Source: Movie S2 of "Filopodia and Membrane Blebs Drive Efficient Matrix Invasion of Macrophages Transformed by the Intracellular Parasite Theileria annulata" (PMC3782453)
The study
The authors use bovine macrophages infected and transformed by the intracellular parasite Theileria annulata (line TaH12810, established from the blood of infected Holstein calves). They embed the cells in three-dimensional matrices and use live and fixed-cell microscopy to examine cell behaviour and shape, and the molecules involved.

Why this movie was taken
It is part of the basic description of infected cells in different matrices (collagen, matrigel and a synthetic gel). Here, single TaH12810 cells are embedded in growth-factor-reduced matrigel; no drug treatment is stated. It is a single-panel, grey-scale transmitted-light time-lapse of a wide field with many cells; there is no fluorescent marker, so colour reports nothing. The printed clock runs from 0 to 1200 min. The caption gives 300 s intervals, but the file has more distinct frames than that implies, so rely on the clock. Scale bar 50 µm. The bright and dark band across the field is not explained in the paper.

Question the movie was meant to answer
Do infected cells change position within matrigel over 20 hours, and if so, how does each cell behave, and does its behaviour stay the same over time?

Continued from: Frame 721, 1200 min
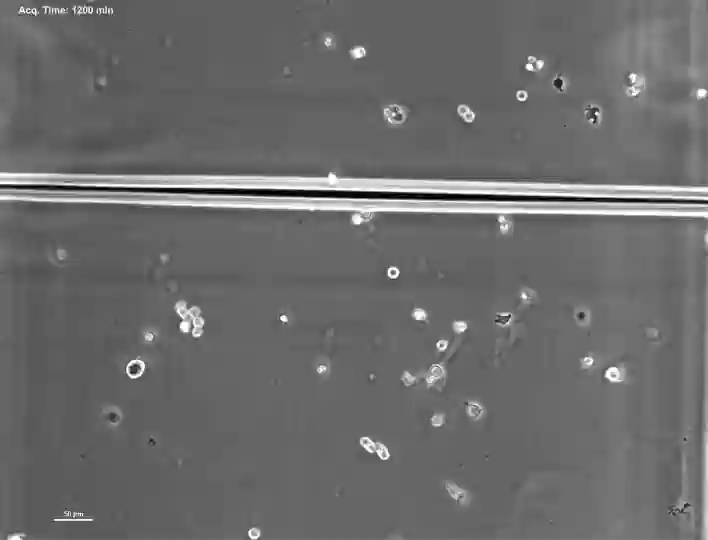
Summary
Theileria-transformed macrophages in matrigel alternate between migration, rest and apparent division. From other work, the schizont drives host proliferation, survival and invasiveness; neither parasite nor signalling is visible here. In the first 150 min one cell makes three round trips of about 35 µm in a gel cavity, a pair does the same in another, one cell repeatedly crosses the band, others relocate, and many are still. Migrating cells round up and become two bodies around 225-250 min; probable daughters then reuse the same paths. The left-of-centre cavity, present from the start, is lengthened by about 300 and again at 535-600 min, and its lower stretch stays open while empty from about 390 to 525, so the gel is durably displaced or degraded. From about 675 min, several cells flatten, advance and round again, probably through cycles of adhesion and contractility. Cells usually move faster in opened paths than when opening gel, although a cell leaving the wide cavity after 1070 min covers about 60 µm of untracked gel. Travel and apparent division continue near 1180 min, while some round cells stay put throughout and one at far left probably dies by 345.

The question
Yes: many infected cells change position within matrigel, but behaviour differs between cells and changes over time. Some shuttle or retrace routes, some disperse, and others remain nearly stationary. The intervals 0000-0150 and 0150-0280 min show shuttling and net travel; 0280-0600 shows a cavity being lengthened and reused; the band is crossed to its far side about nine times between 0015 and 0930, at intervals that grow from 30-45 to 160-180 min, and then not again. A cell at rest for 13 hours sets off near 0800, and moving cells pause. The movie answers clearly that cells relocate and vary, but only partly how each individual behaves, because contacts obscure identity and movement in depth is unmeasured. It cannot identify the molecular mechanism or show that infection causes migration, lacking uninfected controls.

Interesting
1. Cells reuse opened routes, and one of the beaded-trail partners repeatedly returns to its companion (0505, 0660, 0805, 0980 min). The gel may store a low-resistance path, or cells may attract each other. Reuse is fairly certain, its cause is not; in other work protrusive force alone leaves lasting channels in plastic matrix (PMC6175826). Test with fluorescent matrix, protease inhibitors, and artificial tunnels with or without a partner.

2. A cell at far left splits at about 70 min and regains one outline at 245, then splits again at 690 and merges at 795, ending as one round body about 23 µm wide against 18-20 µm at the start. Two failed or reversed cytokineses are the favoured reading, stacking the alternative; confidence is moderate. In other work about 8% of cultured infected TaC12 cells are binucleate, and excess of the schizont protein gp34 raises this (PMC2880791). Test with membrane, nuclear and schizont labels in three-dimensional imaging.

3. Stationary cells apparently divide while others travel, and some later start moving. Proliferation may not require migration, and motility may depend on cell-cycle stage, local gel or parasite load. The contrast is moderately certain, the cause unknown. Test by tracking cell-cycle and parasite reporters alongside local stiffness.

